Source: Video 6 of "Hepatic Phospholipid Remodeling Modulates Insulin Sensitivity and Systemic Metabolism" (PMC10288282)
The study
The authors delete Lpcat3, an enzyme that puts polyunsaturated fatty acids into phosphatidylcholine, in mouse liver, and test what membrane phospholipid composition does to insulin action.

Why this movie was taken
It is one of a set comparing control and Lpcat3-knockout hepatocytes, with or without liposomes of a saturated (DPPC, 16:0/16:0) or polyunsaturated (PAPC, 16:0/20:4) phosphatidylcholine. By its number, this one is control (Lpcat3 fl/fl, no Cre) primary mouse hepatocytes given PAPC liposomes (100 µM, 15 min), then Cy3-labelled insulin (5 nM). Nothing in the frames names the treatment. Single panel, TIRF microscopy, which lights only the cell surface touching the coverslip. The signal, shown in magenta, is Cy3-insulin; individual labelled molecules are described as diffraction-limited spots. Recording began immediately after insulin was added. The printed clock runs from 0 to 199 s; the methods give 2000 frames at 50 ms integration. Scale bar length not stated.

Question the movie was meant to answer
What happens to the Cy3-insulin signal at the surface of control hepatocytes over time after PAPC treatment?

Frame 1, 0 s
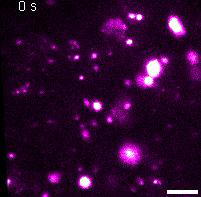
Cy3-insulin is already on the underside of a living hepatocyte, the membrane pressed against the coverslip. There it can bind insulin receptors, which switch on their kinase activity and signal to lower glucose output and promote lipid synthesis. In other work, hepatocytes take occupied receptors in mainly through clathrin-coated pits, and endosomes then sort them for degradation or recycling (PMC8268289), so surface insulin reflects binding minus unbinding and uptake. The surrounding phospholipids could influence receptor mobility, clustering or internalisation. Here cells with intact Lpcat3, which already make polyunsaturated phosphatidylcholine, have probably received extra PAPC, and the movie asks whether bound Cy3-insulin stays, gathers or leaves.

At clock 0 s the surface holds an uneven pattern: scattered small, dim spots that could be single molecules or a few bound together, and several much larger, saturated bodies, two of them touching. Those bodies are far too bright and broad for one molecule. They may be receptor-rich patches or insulin-loaded vesicles near the membrane, but insulin aggregates, insulin stuck to liposomes or glass, or autofluorescent granules, which are common in liver (PMC11999924), are equally possible. The softer, broad patches probably lie slightly deeper. One frame cannot separate bound from internalised insulin, so persistence and movement will matter.

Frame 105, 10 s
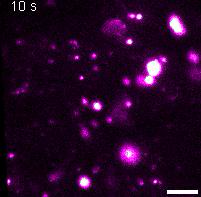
Most of the Cy3-insulin at this surface is held in place rather than diffusing freely: over 10 s nearly all the small spots and every large body keep their positions. Receptors confined in clusters or endocytic sites would behave this way, but so would insulin stuck to the glass.

The cell shows no net gain of insulin. Weak spots lose about a quarter of their signal on average and the diffuse haze between them about a fifth, so a shared cause such as bleaching probably accounts for much of the loss. The patch beside the bright lower body falls further, to about half within several seconds, and spreads, while that body barely changes. It may be moving deeper into the cell, and saturation would hide modest losses from the brightest bodies.

A few spots do move or strengthen. The weak spot on the inner side of the touching pair brightens by about half between 6 and 10 s and shifts slightly, and another spot above the lower body nearly doubles. These are probably vesicles moving within the lit layer, though added insulin is possible; nothing here demonstrates uptake.

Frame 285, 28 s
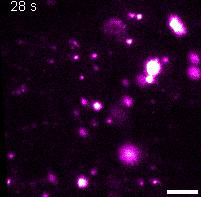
Some of the hepatocyte's compartments move or change shape while others lose signal, so bleaching alone cannot explain the changes. The faint body at the right edge stays dim until about 10 s, then more than doubles by 28 s, while its upper neighbour dims slightly. A compartment approaching the membrane would do this, because TIRF excitation rises steeply near the glass; local insulin accumulation could too. The soft patch near the lower bright body, after its earlier fade, returns close to its starting brightness at 18 to 22 s and fades again by 28 s, probably by bobbing in depth.

The fastest event lies beyond the central spot, on the side away from the touching pair. Between 21 and 23 s one compact weak spot opens out into a thin, faint, beaded line about 1.4 scale bars long. The signal summed along the line stays roughly level, so fluorescent material probably spread out rather than bleaching or detaching. A vesicle drawn into a tubule, or emptying into one, would fit, but neither is proven.

The spot at the edge of the central soft patch slides off it without losing total signal. The small spot on the outer side of the touching pair begins to edge away and the lower bright body drifts slightly, which argues against both being fixed to glass. Many weak spots dim in place, roughly in step with the haze.

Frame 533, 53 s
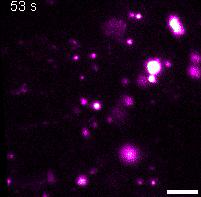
The hepatocyte's bright bodies are creeping independently within the thin layer at its base, while the surface as a whole loses signal. The small spot beside the touching pair keeps edging around and away from the large body. The pair's smaller member slides off the soft patch that stays behind, so these are separate structures. The elongated body and several smaller spots shift in other directions, which rules out simple stage drift. Such short, slow movements would suit vesicles tethered to or crowded by the cortical cytoskeleton, but not sustained motor-driven runs.

The lower bright body, steady until now, loses its saturated core late in the interval without obviously spreading. Many weak spots also fade in place, some over several seconds, suggesting multiple fluorophores rather than one. Bleaching, insulin release or slight inward movement could each contribute.

No convincing new spot replaces these losses, and the approach toward the surface inferred earlier does not continue: the body at the right edge stays bright without strengthening. Uptake remains possible but unshown.

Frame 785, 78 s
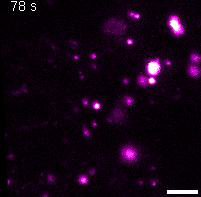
Individual compartments in the hepatocyte now appear to move up and down near the basal membrane, on top of a slow overall loss of signal. The soft patch beside the pair's smaller member gains signal by about 64 s and, after a brief dip, is brighter still by 78 s. The upper of the two right-edge bodies fades by 65 to 70 s and returns by 78 s, while its lower neighbour changes less. Bleaching cannot restore signal. The body below the central spot dims over much the same seconds, then partly recovers in an elongated form, perhaps by tilting or separating into two. Because these two distant dips coincide, part of the cell base may lift and settle; but the soft patch gains meanwhile, so one focus shift cannot explain everything and some vesicles probably move on their own within the steep TIRF field.

Sideways movement stays short: the pair's smaller member edges farther from the large body, and near the elongated body two small neighbouring spots draw together by about a quarter of their spacing, without fusing.

Many weak spots still dim in place, and the large lower body weakens further. Dimming therefore need not mean lost insulin, and the Cy3 cargo's identity and route remain unproven.

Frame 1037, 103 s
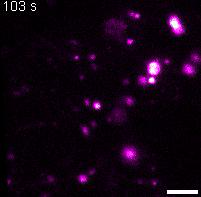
The hepatocyte shifts one compartment sideways while most others stay confined and slowly dim. The lower right-edge body moves inward and away from its upper neighbour by about a third of its own width, mostly between 86 and 100 s. It brightens by roughly half to a peak near 92 s and then falls most of the way back by 103 s, so it probably also rises toward the membrane and sinks again as it travels. The neighbour barely moves and dims again, so they are separate structures. Slow drift driven by the cytoskeleton or by crowding would fit. A sustained run along microtubules would usually be much faster.

Near the central spot, the smaller companion edges closer, but the two remain distinct, with no sign of fusion.

The large body beside the pair's smaller member now loses part of its saturated core without spreading, and the central spot and many weak spots also dim in place. Such widespread loss fits cumulative bleaching, though insulin release or inward movement could add to it. With no clear new spots, net surface binding is not visibly rising; what remains sits mainly in long-lived bodies whose insulin content is unproven.

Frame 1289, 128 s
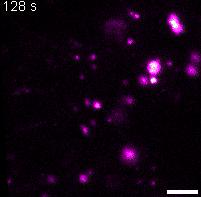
The hepatocyte's compartments keep shifting locally without a sustained direction. The lower right-edge body reverses its earlier inward drift, creeping back outward and closer to its still upper neighbour. The small spot on the outer side of the touching pair also moves outward, mainly from 108 to 122 s, and the pair's smaller member slides the same way more slowly. Their large neighbour does not follow, so this is not stage drift. Slow cortical flow or crowding could nudge nearby vesicles together and would explain the reversal better than directed transport.

The soft patch beside the pair's smaller member dims modestly at 112 to 122 s, then becomes compact and brighter again by 128 s. The lower right-edge body dips and recovers at almost the same time. Recovery rules out bleaching as the whole cause, but the shared timing means this part of the cell base may have lifted and settled, rather than each vesicle moving separately in depth.

Elsewhere, several weak spots fade and the large body's saturated core keeps breaking up, probably mostly through bleaching. No clear new spots, fusion or uptake appear, so net insulin binding or internalisation cannot be read from the dimming.

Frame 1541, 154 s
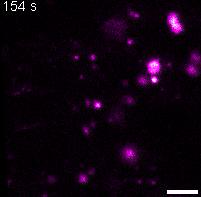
The hepatocyte keeps its long-lived bodies near the basal membrane, moving mostly by small local shifts, while their signal slowly declines. One structure gains: the far end of the thin beaded line, beyond the central spot, about doubles its brightness between 128 and 154 s while the line's other beads dim. Its contents may be collecting at that end, or the end may be settling toward the membrane; fresh insulin binding is less likely, since nothing else gains with it.

The patch beside the pair's smaller member loses its compact bright centre between 128 and 140 s and stays broad and dim to 154 s. The smaller member stays bright, so the compartment has probably moved deeper again, with bleaching perhaps limiting its recovery. The small spot on the outer side of the touching pair weakens steadily until about 146 s and does not recover; bleaching, unbinding or inward movement could explain that.

The elongated body now shows a shallow waist. It may be two vesicles in contact, revealed as its saturated core dims, but its lobes have not visibly separated, so this is not evidence of fission. Surface signal as a whole shows no net gain of insulin, and uptake remains unproven.

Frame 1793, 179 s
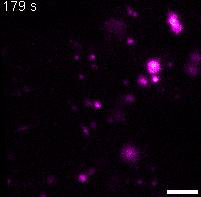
The hepatocyte again appears to move compartments in opposite directions in depth near its basal membrane. The lower right-edge body dips at 158 s, recovers by 162 s, then fades from about 166 to 171 s and stays dim and broad, as a vesicle withdrawing from the TIRF field would. Meanwhile the patch beside the pair's smaller member regains a compact bright centre, mostly by 179 s, and the far end of the beaded line brightens by over half again before levelling off. A focus shift would not readily produce these opposite changes, and bleaching cannot explain the gains. The patch's renewed brightness also weakens my suggestion that bleaching was limiting it.

The elongated body keeps its shallow waist, and its lobes remain joined. The two small spots near it, which drew together earlier, keep their spacing while the line between them turns by about 15 degrees and the brighter one dims to match the other. They look like two structures held together and turning, not a vesicle dividing.

The large lower body and central spot keep losing signal, probably largely through bleaching. Overall bound insulin is not visibly accumulating; the right-edge withdrawal could be inward trafficking, but does not establish insulin uptake.

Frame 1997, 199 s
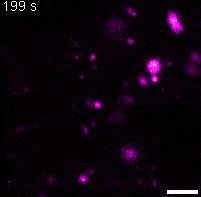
The hepatocyte ends the recording with most long-lived bodies still held near its basal membrane, and none of them clearly completes uptake, fusion or fission. The lower right-edge body stays dim and broad throughout, so its withdrawal outlasts its earlier brief dips, though bleaching may now contribute. The soft patch beside the pair's smaller member dims a little but stays compact, so no further inward movement is evident.

The two small spots near the elongated body stay together at nearly constant spacing and brightness, and the elongated body's waist is unchanged. Neither supports dividing vesicles; connected or touching structures fit better. The far end of the beaded line stays bright, and the large lower body holds roughly steady.

Across the movie the weak spots dim to about a sixth of their starting signal and the haze to about a fifth, yet roughly two thirds of those spots can still be found near their original positions. Most were therefore not visibly lost from the surface, and bleaching is the simplest cause of their fading, though unbinding or uptake of some insulin cannot be excluded. Surface Cy3-insulin shows no visible net accumulation. Any PAPC effect requires the untreated and knockout cells for comparison.

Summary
Insulin binds receptors on the hepatocyte surface. Occupied receptors can then release insulin or carry it into endosomes, so surface Cy3-insulin reflects binding minus release and uptake. TIRF sees only the basal membrane and a thin layer above it.

At 0 s the cell already shows many small, dim spots and several large, saturated bodies. Most spots stay in place rather than diffusing, and they dim in step with the diffuse haze. A few bodies brighten early; the right-edge body more than doubles between about 10 and 28 s, probably by approaching the membrane. Between 21 and 23 s one weak spot opens out into a thin beaded line without obvious loss of total signal.

From about 28 to 199 s, the long-lived bodies creep short distances independently and sometimes reverse, which suits vesicles loosely confined by the cell cortex. Some dim and recover (65–78 s, 112–128 s), by moving in depth singly or with the cell base. From about 125 to 173 s the far end of the beaded line brightens while most bodies dim, and from about 166 s the lower right-edge body fades and stays dim. By 199 s the saturated cores are gone, but the main bodies and roughly two thirds of the weak spots can still be found near their original positions. No fusion, fission or uptake event is clear.

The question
Partly answered. In these presumably PAPC-treated control hepatocytes, surface signal falls to about a quarter over 199 s without visible net accumulation, steeply at first and then more slowly.

The movie does not prove why signal falls. Weak spots and haze fall by similar fractions while most spots keep their places, so bleaching probably dominates; unbinding and internalisation remain possible, and saturation hides early losses from the brightest bodies. The bodies' insulin content is also unproven. In the paper's companion movies, total signal falls to a similar fraction in control cells given DPPC (about 0.3), much less in untreated control cells (about 0.7), and further in knockout cells given DPPC (about 0.16) or PAPC (about 0.06). These are single fields that differ in starting brightness and haze, so they do not show a PAPC effect; that needs several cells per condition and a bleaching control.

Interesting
1. Large bodies are already bright at 0 s, although recording began just after insulin was added. Bright bodies are also present at 0 s in the companion insulin movies viewed and in control cells given labelled transferrin, so they need not be specific to insulin. They may be autofluorescent granules, common in liver (PMC11999924), ligand stuck to glass or liposomes, or loaded endosomes. Confidence moderate. Test: image before insulin, compete with excess unlabelled insulin, and label LAMP1, EEA1 and the liposomes.

2. Bodies change brightness in opposite directions, notably at 166–179 s, so compartments probably bob within the TIRF layer. Loose cortical tethering could explain this, although some dips coincide and may be the cell base lifting. Confidence moderate to high for depth movement, low for mechanism. Test: alternate TIRF angles or add widefield imaging, then perturb actin or microtubules.

3. A compact spot becomes a beaded line about 1.4 scale bars long within about 2 s, and the line's far end later brightens about fourfold from its low near 114 s. A vesicle drawn into, or emptying into, a tubule could do this, as could a fibre of the cell margin settling onto the glass. Confidence high that the shape changed, low for its cause. Test: label recycling-endosome tubules (Rab11), microtubules and the plasma membrane in a second channel.

